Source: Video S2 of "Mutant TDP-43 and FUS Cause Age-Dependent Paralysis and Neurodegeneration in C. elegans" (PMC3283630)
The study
The authors made transgenic worms that express full-length, untagged human TDP-43 or FUS, wild type or carrying an ALS-linked mutation, in the 26 GABAergic motor neurons from the unc-47 promoter, and examined their movement, lifespan and neurons.

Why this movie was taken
It is part of a motility test in liquid. Age-synchronized young adults were placed in 96-well plates (20 µl and about 20-30 worms per well) at 20°C on a shaker and viewed by stereomicroscope. The worms here carry mutant TDP-43 (A315T) and had been in liquid for 6 hours. The view is a single greyscale panel of one well, with no fluorescent marker; the worms are the thin dark elongated shapes. The methods state 300 frames per second for the videos; the file has 299 frames, but the real interval between them is not confirmed. No clock or scale bar is shown. The genotype and time point come from the caption, not from labels in the frames.

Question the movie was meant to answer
How much, and in what way, do the individual worms in the well move at this time point?

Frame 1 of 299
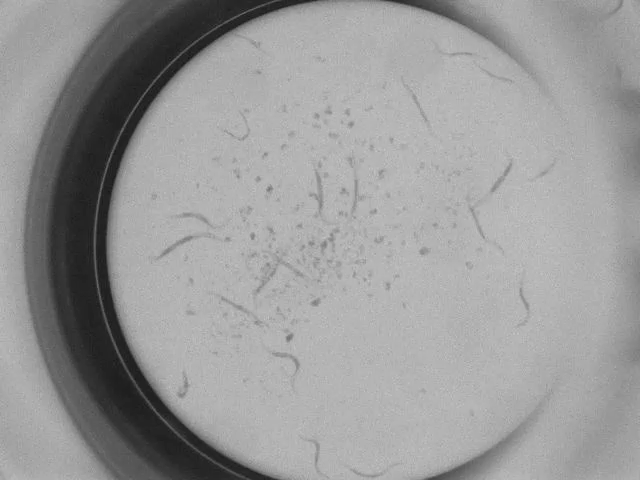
The system is a locomotor circuit read out through whole animals: roughly 20 young adult *C. elegans* are visible in one well. A worm in liquid normally swims by bending its body alternately to the dorsal and ventral side. Cholinergic motor neurons contract the body-wall muscle on one side, while GABAergic D-type neurons (19 of the 26 GABA cells) relax the opposite side; the other seven serve head movement, defecation and sleep-like quiescence. In other work, worms lacking GABA signalling can still bend but swim more slowly and with a lower bending frequency; a harsh touch makes wild-type worms shorten briefly and these mutants shorten more (PMC7986531). Here the *unc-47* promoter drives human TDP-43 A315T in these inhibitory neurons, so the test asks whether they still support sustained swimming after 6 hours, a demanding load on the circuit.

The worms hold mixed postures: several lie nearly straight, including some among the central particles, others form shallow arcs, and a few are sharply curved or hooked, as near the lower-left wall. Such bends show that some bodies are flexed on one side, but a single frame cannot separate an active stroke from a held posture. The straight worms could be idle, paralysed or passing through mid-stroke. Whether each body changes shape in later frames will decide.

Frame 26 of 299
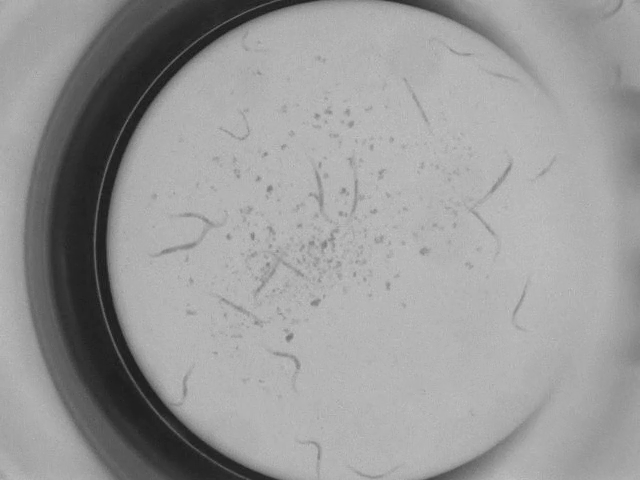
The worms split into active and still animals, so the GABA-neuron transgene has not stopped all swimming at 6 hours. The worm by the lower-left wall unfolds from its tight hook, straightens, then curves its far end toward the wall, so its hook was part of a stroke. The worm at the bottom edge reverses its arc and returns to it, and the one near the right wall goes from a sigmoid to a J. Such reversals need alternating dorsal and ventral muscle contraction, and the particles barely move, so currents do not explain them.

The lower worm of the left pair bends sharply at one end while the rest stays almost straight, so its stroke is regional. Most worms among the particles keep their straight shapes, and the U-shaped worm above them barely changes. They may be paralysed or quiescent; this interval cannot say which.

The bottom-edge worm's full bend cycle takes about 24 frames, implausibly fast at 300 frames per second. Wild-type worms in the study's 6-hour control well mostly cycle in about 15 frames, and a healthy worm makes just over four half-strokes, or two cycles, a second (PMC2729753). The frame rate is therefore probably near 30 per second, and this worm swims at a little over one cycle a second.

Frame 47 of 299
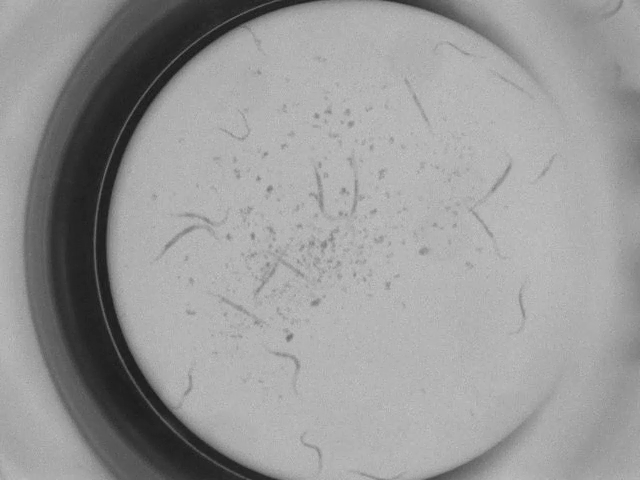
The worms now fall along a graded range, from whole-body swimming through movement of one end to stillness, rather than two clean groups. The worm by the upper-left wall alternates J-shaped and extended postures about twice, and the right-wall worm throws its lower end to the opposite side. Their motor circuits can therefore still alternate dorsal and ventral contraction despite TDP-43 A315T in the GABA neurons.

The lower worm of the left pair straightens, flexes the other way, then holds that arc for roughly the last ten frames, so its slow stroke stalls at a bend. In the V-shaped pair near the right side, the lower worm moves mainly its tip. Weak relaxation opposite a bend could limit these strokes, but so could fatigue.

The U-shaped worm, the hooked worm below the particles and most straight worms still hold their postures. Wild-type worms also pause during long swims, so stillness alone does not show GABA-neuron failure.

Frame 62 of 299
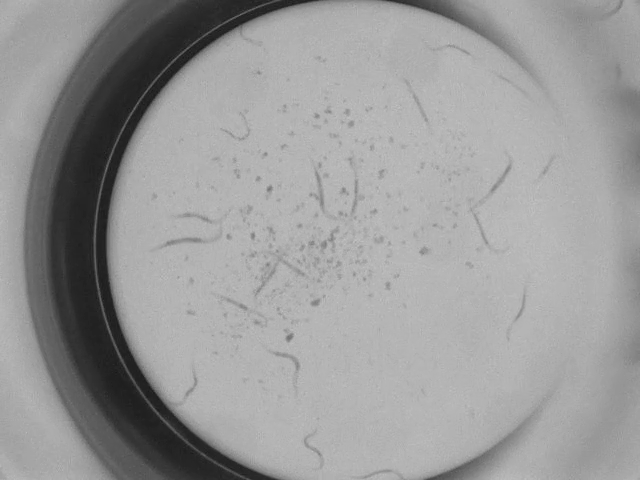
The lower worm of the left pair now leaves its held bend, so the stall was a pause in the stroke rather than a fixed contracture. Its inner end first levels out, then curls to the opposite side, while the rest of the body flattens. Elastic recoil could straighten a relaxing body, but the opposite curl needs muscle contraction on the other side, so the circuit can still switch sides, slowly.

The lower worm of the V-shaped pair likewise turns its free tip into a hook while its other end stays in place. One nearly straight worm beside the particles also curls just its tip, so it is not wholly paralysed. Motor output that reaches only part of the body would explain this, whether from altered inhibition or fatigue.

The bottom-edge worm reverses its arc again, and the right-wall worm unfolds its lower hook. The U-shaped worm, the hooked worm below the particles and the crossed straight worms barely change, so the graded range persists.

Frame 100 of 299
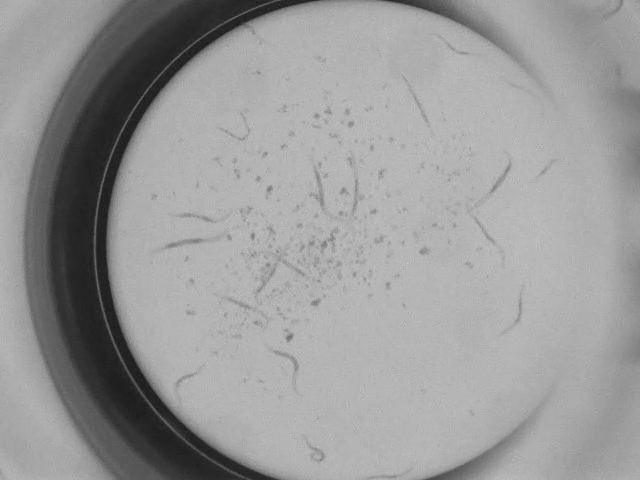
The lower worm of the left pair now switches sides again, so its slow stroke is a repeating alternation. Its inner end stays flexed toward its neighbour at first, then flips to the far side, holds there for about a dozen frames and straightens by the end. The outer half shows little bending. A rapid flip between long holds suggests that the pattern generator still switches sides but lingers in each state; weakened cross-inhibition could do this, as could fatigue.

The lower worm of the V-shaped pair releases its tip hook and bends the tip downward. Near the bottom edge, an S-shaped worm tightens one end into a small loop, a deep, one-sided contraction. The lower-left wall worm and the right-wall worm keep reshaping their whole bodies.

The crossed straight worms remain still, and the hooked worm shifts only its thin end. The large U among the particles is probably two motionless worms end to end, since each arm is nearly a body length.

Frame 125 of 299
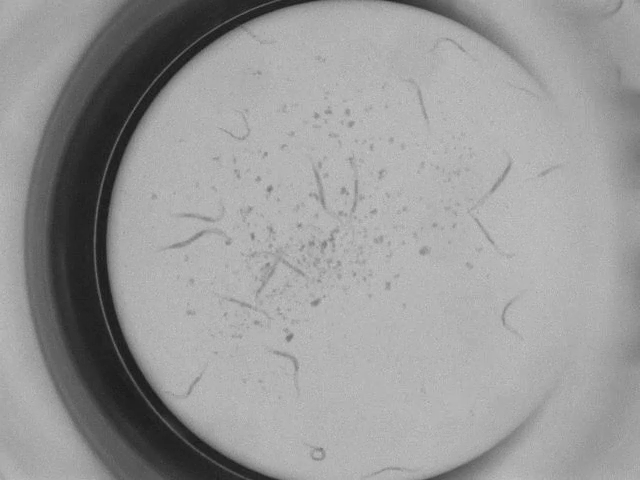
The lower worm of the left pair now sends a bend along its body, so its stroke is not always confined to one end. Its inner end curls toward its neighbour, the bend deepens and shifts toward mid-body, and the inner tip then swings the opposite way, leaving an S. This time it switches without a long hold. Successive body regions can still be recruited in order, probably through proprioceptive coupling between motor neurons, though activity remains intermittent.

The lower-left wall, right-wall and bottom-edge worms again reverse their bends, and the worm near the top rim inverts its arc. A previously straight worm above the V-shaped pair hooks one tip from about frame 108, so its stillness was not complete paralysis.

By contrast, the looped worm closes into a ring and holds it. Sustained one-sided contraction, weak opposing drive or a pause could explain this. The large U stays still.

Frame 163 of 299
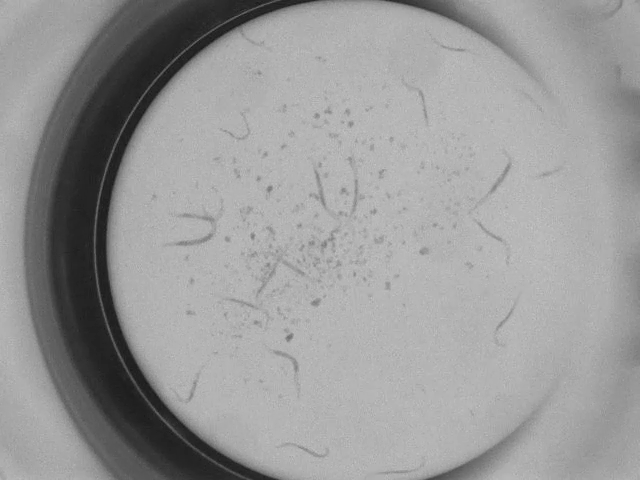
The lower worm of the left pair now swims without long holds, and its cycle shortens: its curl toward its neighbour near frame 138 comes about 31 frames after the previous one, and the next follows about 25 frames later. Between them it passes the bend outward as its inner end swings away. Its earlier stalls were therefore intermittent: the circuit can still alternate sides and recruit successive muscles, so a fixed loss of cross-inhibition is unlikely to explain them alone.

The ring-shaped worm holds its loop briefly, then opens into a shallow S with one hooked end. That rules out a permanent contracture; its one-sided contraction relaxed, though whether GABA release, falling cholinergic drive or elastic recoil ended it cannot be told.

The once-straight worm above the V-pair keeps its bend, which creeps from the tip almost to mid-body over the whole interval. Its muscles are thus recruited in order, but far more slowly than in its neighbours. The V-pair's lower worm hooks its tip, then lets that bend move part-way along its body. The right-wall worm inverts its arc and hooks its lower end again, a slightly longer cycle than before. The large U, crossed worms and hooked worm hold their shapes, so activity varies both between animals and within one animal over time.

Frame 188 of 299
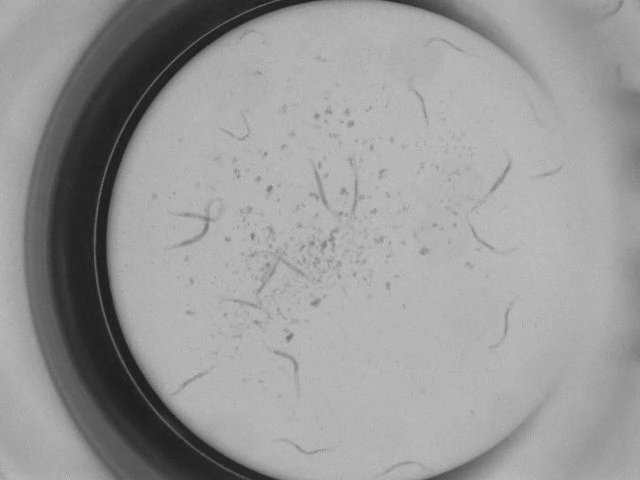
The active worms keep swimming, but at different rates: in the same interval, some finish a full bend cycle while others make only one switch. The lower worm of the left pair uncurls, extends its inner end to the far side, then curls it back into a tight loop by its neighbour, its second similar cycle in a row without a long stall. The bottom-edge, top-rim and right-wall worms each end bent to the opposite side. Because all share the same liquid, these differences probably reflect each animal's motor drive, perhaps through variable transgene effects, arousal or fatigue.

The lower-left wall worm shows the wave: its bend moves inward from the wall-side end while that tip hooks the opposite way, then the body straightens. Bend propagation and side-switching therefore survive in this animal. The formerly looped worm also shifts its hook from one end to the other, then flattens into a shallow wave.

The once-straight worm above the V-pair now bends its tip to the opposite side while its first bend fades beyond mid-body. Its slow activity is therefore real side-switching, not a twitch. The V-pair's lower worm still swings mainly its tip. The crossed worms and the right arm of the large U stay still, while the large U's left arm pivots by about four degrees, too little and too slow to call a stroke.

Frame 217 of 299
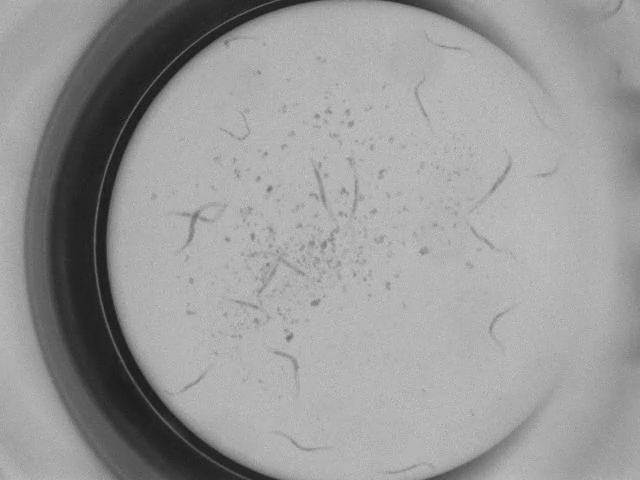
The left pair's lower worm now swims rhythmically: it has finished a third cycle in a row without a long hold. Its inner end uncurls, extends away from its neighbour by mid-interval, then folds back, and about 24 frames after the first loop the body repeats nearly the same shape. Such regularity suggests that rhythm generation and proprioceptive coupling still work in this animal, so its earlier stalls were probably changes of state rather than a constant defect.

The bottom-edge worm goes from arch to sag by about frame 204, and its leading end has begun the next arch by frame 217. Successive sags now come about 34 frames apart, against about 24 at the start, so its rhythm is slowing. The right-wall worm straightens and then settles into a deep C, hooking its lower end first, while the top-rim worm inverts its arc once. The formerly looped worm goes from a shallow wave through a flat posture to a U and back, so it has recovered a repeating stroke. The once-straight worm above the V-pair moves its second bend toward mid-body. The lower worm of the V-shaped pair again flips mainly its tip.

The small U, the hooked worm, the crossed worms and the large U have not joined the swimming across many cycles of their neighbours, but paralysis and quiescence remain indistinguishable without a touch test.

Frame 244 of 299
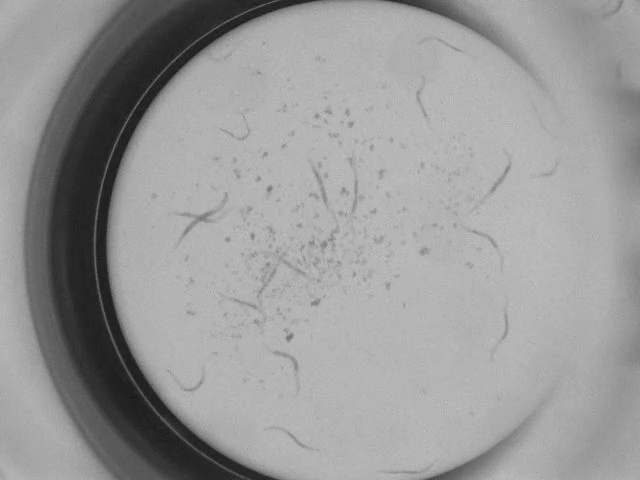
The swimmers set their tempos independently: the left pair's lower worm speeds up slightly while the bottom-edge and lower-left wall worms slow. The left pair's lower worm repeats its loop after about 20 frames. The formerly looped worm completes a cycle in about 25 frames, going from arch to sag and back toward an arch, its waves now running along the whole body. These circuits can still alternate sides quickly at 6 hours.

The bottom-edge worm instead holds its arch until about frame 233 and only then sags, so its successive sags are about 40 frames apart. The lower-left wall worm bends to one side, tightens over about 20 frames into a near-closed U, then only partly reopens. These long bends suggest delayed side-switching; weak cross-inhibition is one possible cause, but so are fatigue and altered arousal. The right-wall worm flips its C early, within its usual cycle of about 46 frames.

The V-pair's lower worm now curves over much of its length, so its usual tip-only stroke is not a fixed limit on recruiting muscle. The once-straight worm above it bends its tip back to the first side, leaving an S-shaped body.

The small U, hooked worm and crossed worms nearly hold their postures; the large U's left arm pivots slowly while its right arm stays fixed.

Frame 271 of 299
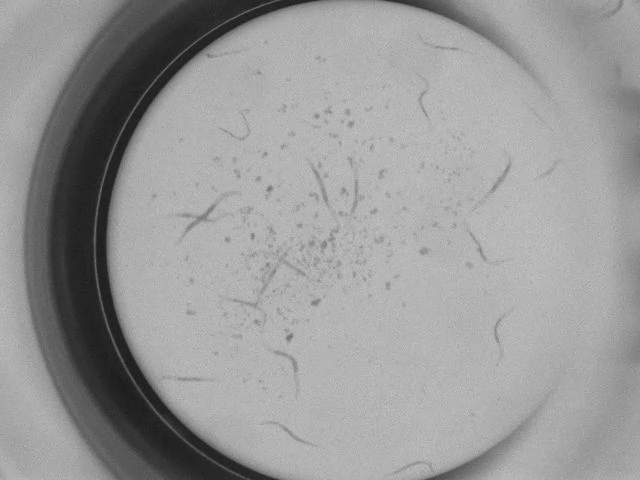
The lower-left wall worm passes from swimming into stillness. It unfolds from its deep U through an S, with the wall-side tip hooking the opposite way, then lies almost straight for about the last 14 frames. Its side-switching therefore resumes after the earlier delay, then motor output drops. The straight hold suggests balanced muscle tone on both sides, rather than a one-sided contraction; it cannot show whether that tone is low or high. At about 30 frames per second this is only half a second, whereas wild-type quiescent bouts in liquid last minutes on average, with body-wall muscle uniformly contracted (PMC2834598). It is thus better called a pause, and it cannot exclude paralysis in the persistently straight worms.

Other circuits keep oscillating. The left pair's lower worm loops again, extends, curls less deeply about 18 frames later and extends once more. The formerly looped worm hooks one end, then returns to its starting wave after a full cycle. The right-wall worm flips into a deep C within its usual cycle, and the V-pair's lower worm throws its tip to the other side, about 70 frames after it last did so. The worm above it keeps its S-shape.

The small U stays fixed and the lower hooked worm keeps its shape, while the large U's left arm goes on pivoting slowly.

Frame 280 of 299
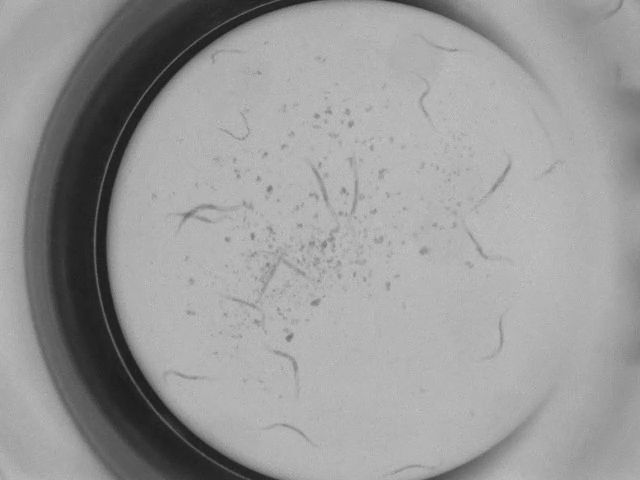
The lower-left wall worm leaves its straight pause and starts moving again from one end. Its wall-side tip begins to dip by about frame 275 and becomes a clear hook by frame 280, while the rest of the body stays almost straight. The earlier stillness was therefore a reversible drop in motor output, not loss of the ability to contract. The restart at one end suggests that local motor drive recovers before the bend spreads, but whether this end is the head cannot be told.

The left pair's swimmer, whose inner half now lies across its neighbour, arches that end over to the side opposite its earlier curls by mid-interval, then extends it outward into a shallow S, so its rapid alternation continues. The right-wall worm swings its lower end across and inverts its arc, keeping its regular cycle. The upper-left wall worm also hooks one end.

The V-pair's lower worm nearly holds its bend, the worm above it keeps its S, and the small U and hooked worm stay still, so activity remains uneven between animals.

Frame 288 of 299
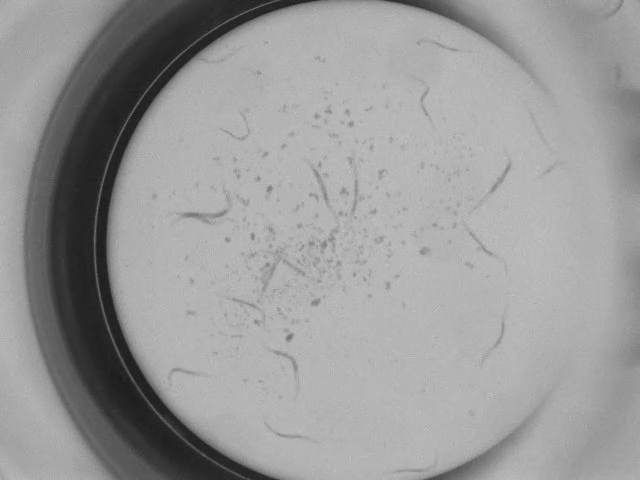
The lower-left wall worm now builds a larger bend from its one-ended restart. The hook at its wall-side tip deepens and takes in more of the neighbouring body, while the inner half stays nearly straight. Muscle recruitment is therefore spreading inward, which supports a recovering motor drive over a passive twitch, though no full wave has yet followed.

The swimmers keep switching sides. The formerly looped worm near the bottom edge goes from an arch through a nearly straight posture to a sag, one end turning up by frame 288. The switch itself takes about eight frames, but it comes roughly 28 frames after the worm's previous sag, so its full cycle is no faster than before. The left pair's swimmer flattens its S and throws its inner end into a sharp hook, and the upper-left wall worm unhooks into the opposite arc.

The right-wall worm loses most of its lower hook, while the V-pair's lower worm again swings mainly its tip. The small U, lower hooked worm and crossed straight worms remain almost still, with the cause still unresolved.

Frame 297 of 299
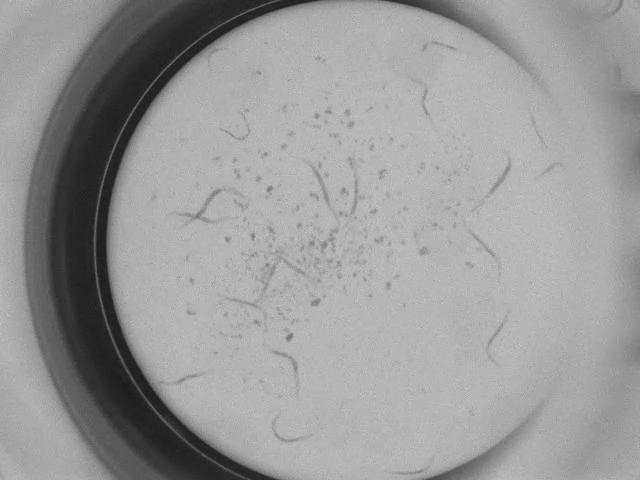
The lower-left wall worm returns to swimming. Its wall-side tip swings out of the hook toward the wall while the bend shifts inward, passing through an S by about frame 293 and flattening by frame 297. This supplies the travelling bend missing from the last note, so recovery now includes switching sides and probably proprioceptive recruitment along the body.

The left pair's swimmer reverses its sharp hook in about nine frames: its inner end straightens, then arches over and curls back toward its neighbour. The right-wall worm also inverts its arc, while the formerly looped worm near the bottom edge deepens its sag into a hook. Fast alternation thus persists in some animals.

The V-pair's lower worm again moves mainly its tip, and the small U, lower hooked worm and crossed worms remain almost still. At 6 hours, these TDP-43 A315T worms range from active swimming to prolonged stillness; without control worms or touch, this movie alone cannot assign the stillness to GABA-neuron failure, fatigue or quiescence.

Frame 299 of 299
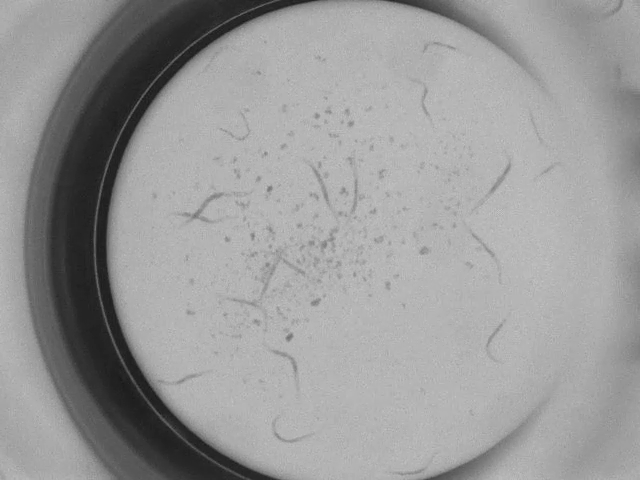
The left pair's swimmer is still in mid-stroke as the record ends: its inner end uncurls over two frames and extends outward, leaving a shallow S. The muscle holding that curl has probably shut off while the opposite side begins to contract. Elastic recoil could account for part of so brief an unfolding, but its earlier repeated curls to both sides favour an active stroke. The upper-left wall worm also flattens its arc until it is nearly straight, and the right-wall worm shifts only slightly.

The lower-left wall worm stays shallowly bent, too short a hold to call a new pause. The V-pair's lower worm, small U, lower hooked worm, crossed worms and large U show no clear change.

The movie ends with a mixed population: several TDP-43 A315T worms still alternate sides at 6 hours, while others never join in. Comparing the still fraction with control and wild-type TDP-43 worms would test whether the mutant protein is responsible.

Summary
Worms swim by alternating dorsal and ventral muscle contraction: cholinergic neurons contract one side while GABAergic D-type neurons relax the other. Here those inhibitory neurons carry human TDP-43 A315T, and the worms had been in liquid for 6 hours. Each active worm keeps its own tempo. The upper-left wall worm cycles about every 18 frames and the right-wall worm steadily about every 46. The left pair's lower worm speeds up, from 40-50 frames per cycle with held bends (1-107) to about 20-22 (163-299), while the bottom-edge worm slows from about 24 to 45. The worm that tightens into a ring (100-140) opens and then swims with whole-body waves about every 27 frames (from 165). The lower-left wall worm swims, slows into a deep U (217-244), lies straight (about 257-271), restarts from one end (275-288) and passes a bend inward (by 297). The V-pair's lower worm throws mainly its tip, about every 68 frames. The straight worm above it starts bending near 108 and sends slow bends toward mid-body to the end. The small U, the V-pair's upper worm and the large U's right arm do not move; the hooked and crossed worms only shift slightly, and the large U's left arm pivots about 19 degrees. Most active worms stay within about a body length of where they began.

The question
The movie shows clearly how movement varies: whole-body swimming, slow or one-ended bending, pausing and prolonged stillness. Its commonest cycle is about 30 frames, against about 15 in the companion movies of wild-type worms at 6 hours and of A315T worms at time 0, and 14 in wild-type TDP-43 worms at 6 hours. In those movies many worms also travel in long tracks. Healthy worms make just over two cycles a second (PMC2729753), so the rate is probably near 30 frames per second and the 299 frames span about 10 seconds. Slowing with preserved bending fits weak inhibition: worms lacking GABA release swim at lower frequency and speed (PMC7986531). Each condition is one well, and a few still worms also appear in the A315T time-0 and wild-type wells. Wild-type quiescent bouts average nearly five minutes (PMC2834598), longer than this movie. Without touch, stillness here cannot be called paralysis.

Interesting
1. Tempo changes in opposite directions in the same liquid: the left pair's lower worm more than doubles its rate while the bottom-edge worm nearly halves. Shared temperature or fluid cannot explain this; changes of arousal or fatigue within each animal could. The measurement is clear, the cause a guess. Longer recordings with calcium imaging of D-type neurons in mutant and control worms would test it.

2. The lower-left wall worm restarts from one end before a bend travels along its body (275-297), and the straight worm above the V-pair starts in the same way (from 108), far more slowly. Local drive may recover first and recruit neighbours through proprioception. I am confident of the sequence, but less so of the mechanism. Identifying the head and holding part of the body in a microfluidic channel would test whether bending spreads the drive.

3. Still worms hold different shapes: the crossed worms are nearly straight, the small U bent (1-299). Straight animals may be relaxed or balanced; bent ones may have uneven muscle tone, or be rigid or dead. In other work, loss of GABA increases quiescence in liquid and a GABA agonist promotes swimming (PMC2834598). Touch, muscle calcium imaging and the agonist muscimol, followed by scoring D-neuron integrity, could separate these.

